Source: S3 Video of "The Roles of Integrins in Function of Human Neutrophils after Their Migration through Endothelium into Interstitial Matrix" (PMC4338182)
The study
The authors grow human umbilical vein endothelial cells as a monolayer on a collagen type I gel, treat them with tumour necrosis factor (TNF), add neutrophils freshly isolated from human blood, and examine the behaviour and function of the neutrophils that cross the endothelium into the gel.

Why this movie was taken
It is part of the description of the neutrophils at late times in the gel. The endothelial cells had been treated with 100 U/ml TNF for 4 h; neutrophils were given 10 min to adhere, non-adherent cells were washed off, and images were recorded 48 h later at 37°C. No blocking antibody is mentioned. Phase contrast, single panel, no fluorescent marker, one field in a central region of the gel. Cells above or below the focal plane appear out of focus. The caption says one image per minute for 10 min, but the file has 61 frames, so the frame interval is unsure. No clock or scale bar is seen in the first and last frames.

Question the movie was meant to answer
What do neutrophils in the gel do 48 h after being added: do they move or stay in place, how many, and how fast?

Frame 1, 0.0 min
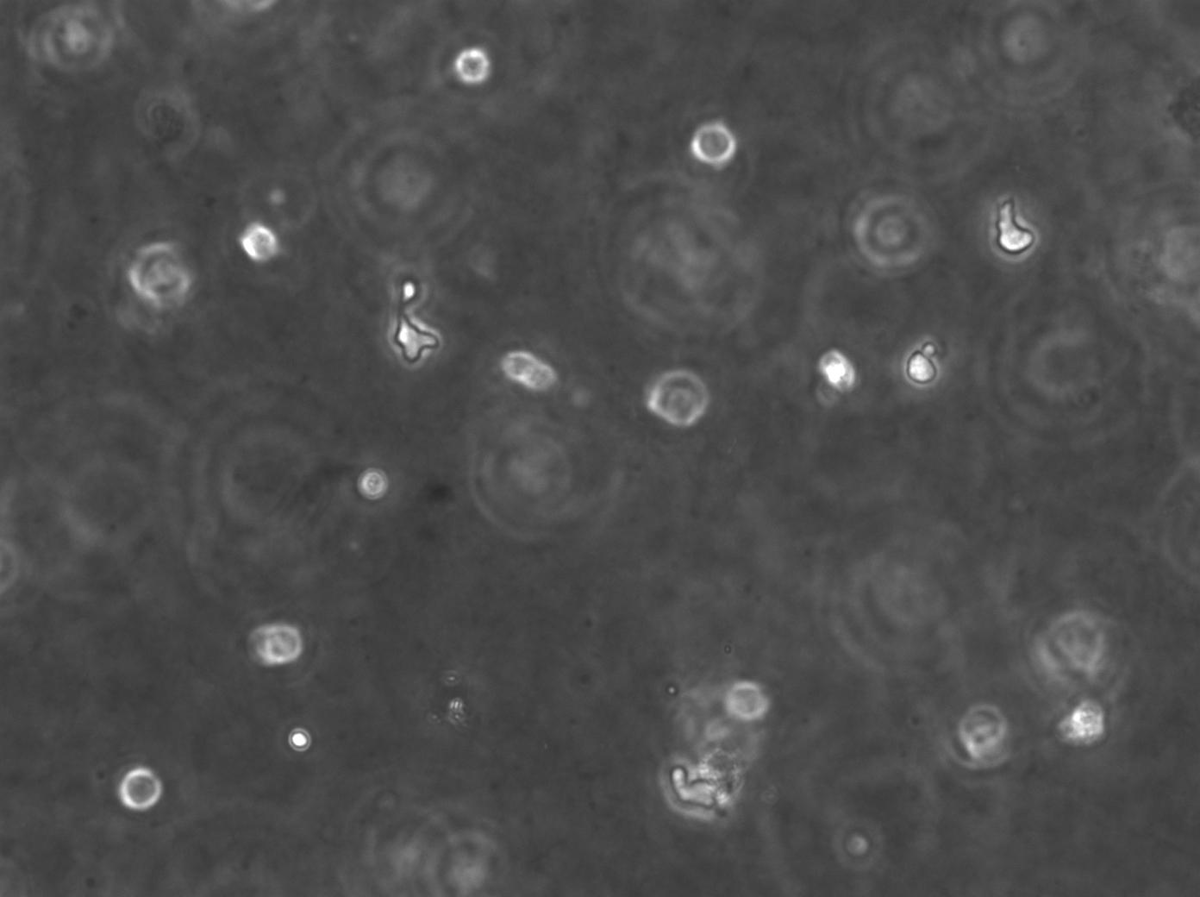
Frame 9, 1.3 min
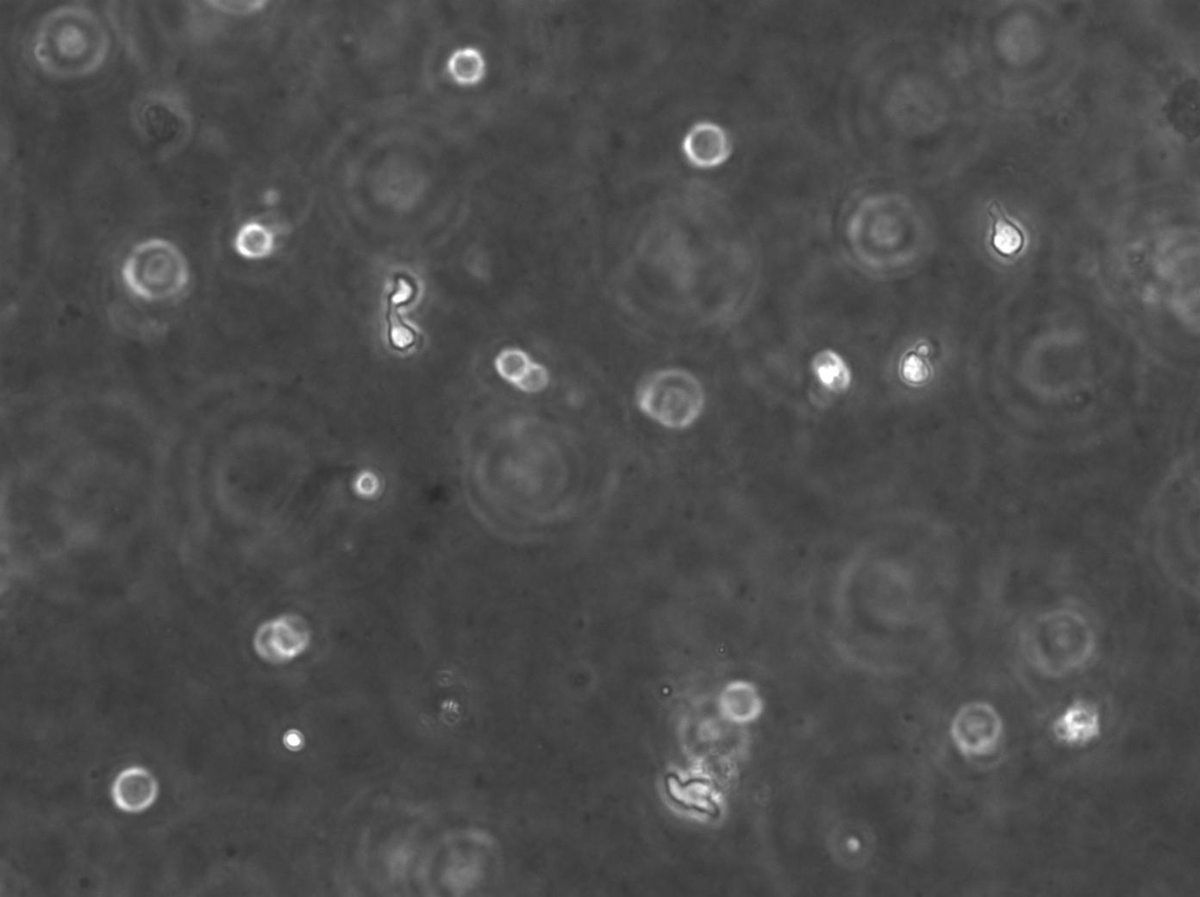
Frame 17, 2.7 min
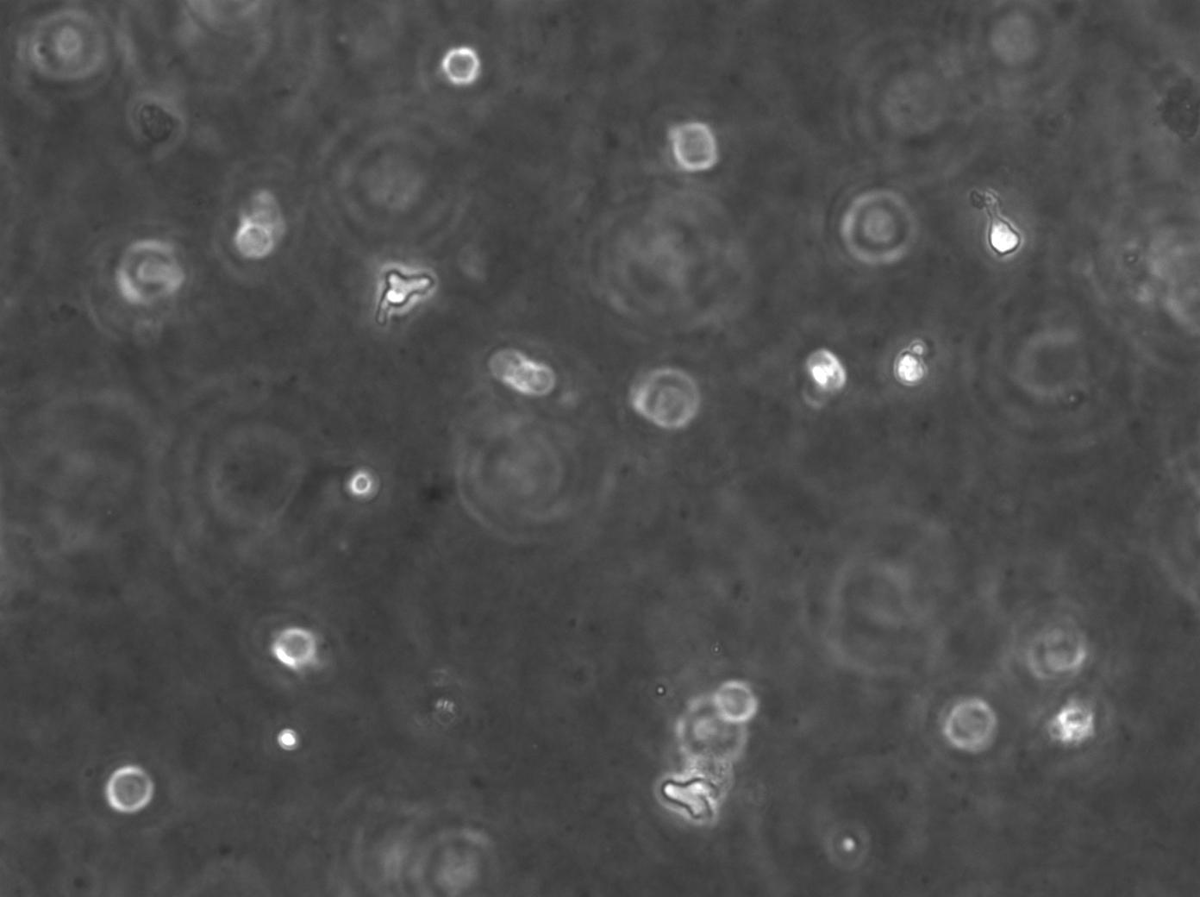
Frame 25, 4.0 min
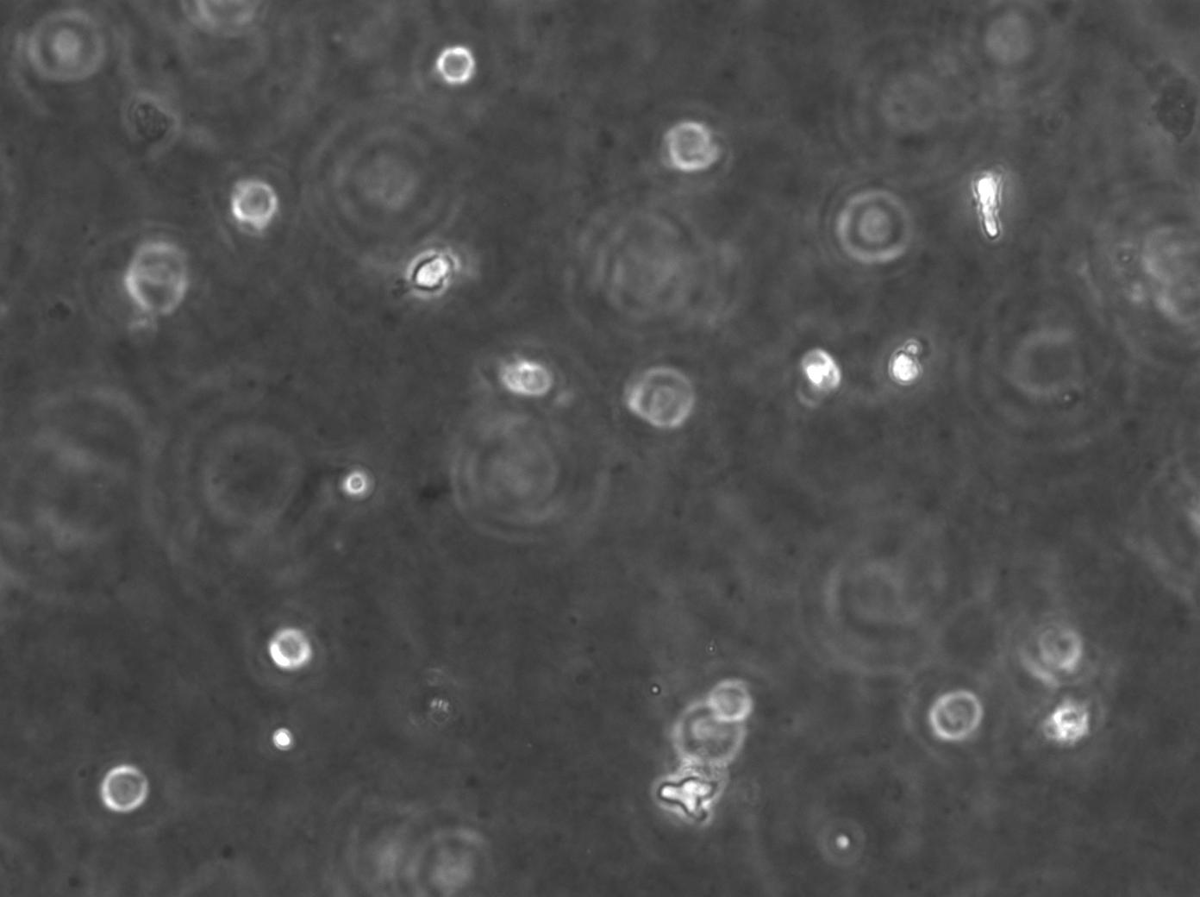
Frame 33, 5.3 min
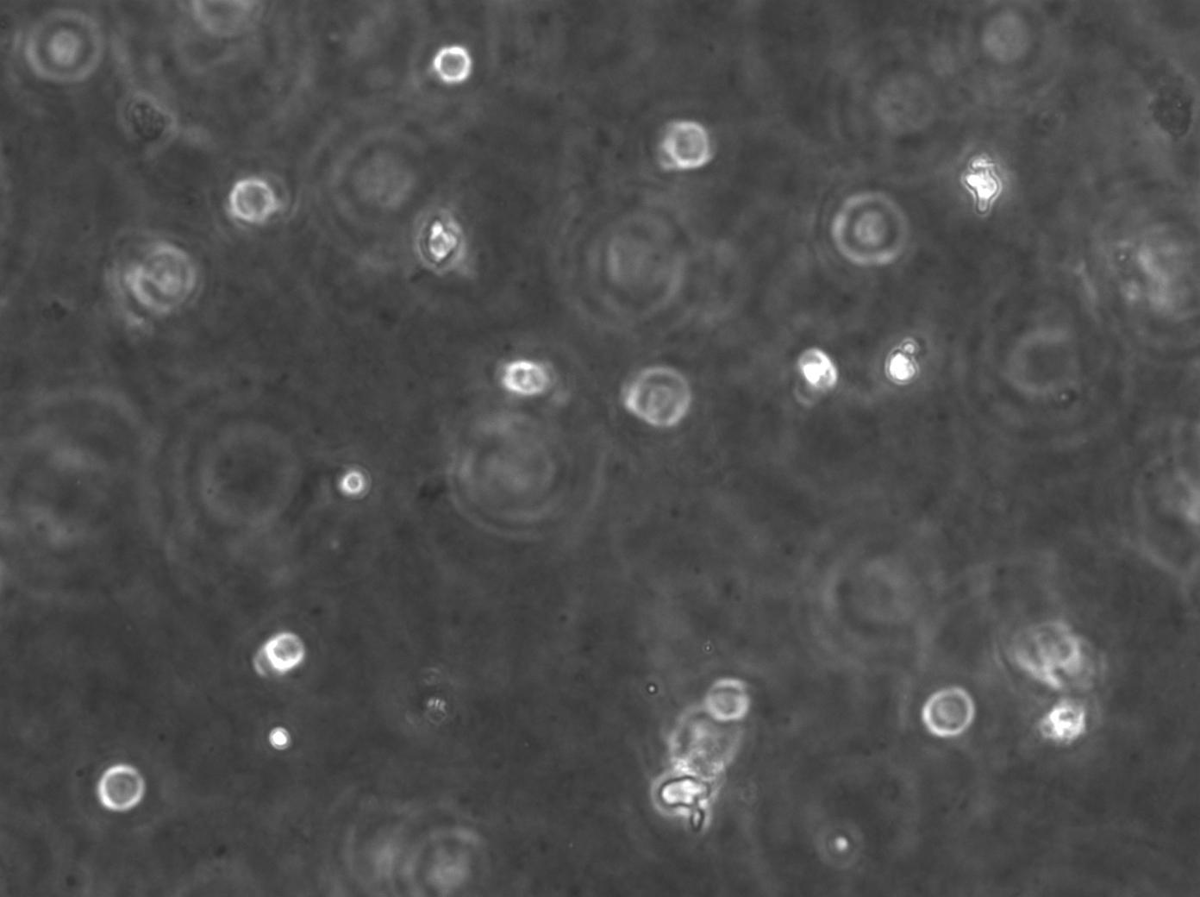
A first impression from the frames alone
Five separate movers all end displaced toward the same edge of the field. Seen, by eye from the contact sheets: after subtracting the sideways drift of inert cells, these five cells all end displaced mainly toward the upper edge, by very roughly one to three cell diameters, although inert objects show almost no drift in that direction. They are far apart, differ in speed and mode (burst, creep, rest then burst) and move at different times. The notes treat each path as independent searching. Inference: a shared cue such as a chemical gradient, aligned collagen or a gel stiffness gradient could bias otherwise random steps. Counterexamples exist: the folded lower-right cell and the blurred left cell shift mostly sideways, and a blurred cell enters from the top edge. The grouping was chosen after looking.

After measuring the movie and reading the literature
Five cells shift alike, but no proven common direction
Five human neutrophils in a collagen gel do end up displaced the same way, but of the twelve moving cells I could follow six do not, and the whole set shows no reliable common direction, although twelve cells cannot rule out a weak one.

Neutrophils two days in a collagen gel still crawl, and the first reader saw five of them finish nearer the same edge. A shared heading would suggest a sideways gradient or aligned collagen.

The decisive tests are other 48 h fields and fibre imaging; neither can be run from these files. What can be run is a count of every mover, drift control, and the 24 h movie.

The five displacements are real. Ten inert objects fix the background motion to about 1 px. After subtraction 5 of 5 named cells have moved up by about 46 to 98 px, one to two and a half diameters, while stationary controls moved 2 px or less. Focus does not fully drop out as a cause: in the z-stack, images of cells shifted up to 24 px with depth, in varied directions. Two of the five stay sharp, so this cannot explain them.

The five are a selection. Of the twelve movers I could resolve, six go up, one of them very blurred and not confirmed by an automatic track; six do not. Two blurred cells moving right and down were confirmed by a second track. For all twelve, directions do not differ from random (Rayleigh p = 0.26); for the nine with automatic tracks p = 0.29. The same test picks out the known stage drift. Headings also change: two of the five go mainly left in the second half. In the 24 h movie thirteen movers give p = 0.67, and eight unambiguous tracks p = 0.91.

Several measurements go the other way. Cells entering at an edge must move inward; without them, the eight large movers point up with p about 0.04, or 0.097 for seven automatically confirmed large movers with the doubtful cell also left out. Six cells within 33 degrees is a 2-4% event, and an axial preference appears in every subset (p 0.004 to 0.043). These were chosen after seeing the data, and the two groups are not opposite as fibre guidance predicts. Twelve cells would usually miss a weak bias.

The paper gives motile fraction and speed, treats random direction as an assumption, and plots no in-plane direction in any of its eight figures. Non-directional wandering is the ordinary description of neutrophils in inflamed tissue. Independent meandering with a post-hoc grouping is the best reading, at about 70%; the cause of the headings is untested.

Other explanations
1. Weak or local shared chemical gradient (about 9%). For: the six-cell cluster; p about 0.04 in the large movers present from the start. Against: the left blurred cell goes right and down about 100 px from the upper-left cell going up; the right blurred cell goes right and down about 130 px from the creeping cell. The gradient expected from the layout runs through the gel depth (inference). Untested.
2. Aligned collagen or another shared axis (about 12%). For: axial p 0.004-0.043 in every subset tried. Against: post hoc; 10 px jitter spreads p over 0.001-0.12; the groups point to about 103 and -25 deg, not opposite; S2 gives axial p 0.09-0.12 about a different axis. Fibres not imaged.
3. Depth motion projected sideways by the optics (about 4%). For: in S1 cell images that could be followed shifted up to 18 px sideways and 24 px vertically over roughly 110-130 um of focus, not negligible against shifts of 40-48 px. Against: those S1 shifts point different ways; the S1 estimator was poor on strongly defocused or crowded cells; the tapered and strand-linked cells stay sharp. So it is excluded for those two, not for the three smaller shifts.
4. Stage drift, gel flow or local gel deformation (about 1%). Inert objects agree to about 1 px.
5. Swarming toward a point outside the field (about 4%). Against: near-parallel upward paths, and the top entrant moves inward. Not directly testable in one field.

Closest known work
Nearest, opened in part: PMC9038224, a review stating that neutrophil paths in inflamed interstitium appear non-directional, best described as a random walk, and that gradients direct migration. Same: mixed, meandering headings. Differs: mostly intravital, not 48 h in an endothelium-covered gel. Nothing is left as a new finding; only an untested weak bias remains.
PMC4320071, opened in part: human neutrophils in 3D collagen, separating chemokinesis from chemotaxis to CXCL8. Differs: imposed stimulus, no endothelium.
PMC7372224 (swarming) and PMC8956187 (self-made contact guidance): abstracts in search only.

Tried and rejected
- Adaptive template tracking lagged behind shape-changing cells; replaced by intensity centroids.
- First track of the right blurred cell jumped to its neighbour; a ring-symmetry second read restored its direction.
- The same method failed on the very blurred 'sixth' upward cell, which stays by eye only.
- Stage drift and gel stretch rejected.
- S1 depth-shift control only partly reassuring.
- Ring radius too noisy to sign depth motion.
- Axial alignment nominally significant, post hoc, not seen in S2.
- My first draft called the depth shifts 'mostly far less' than the limit; withdrawn.

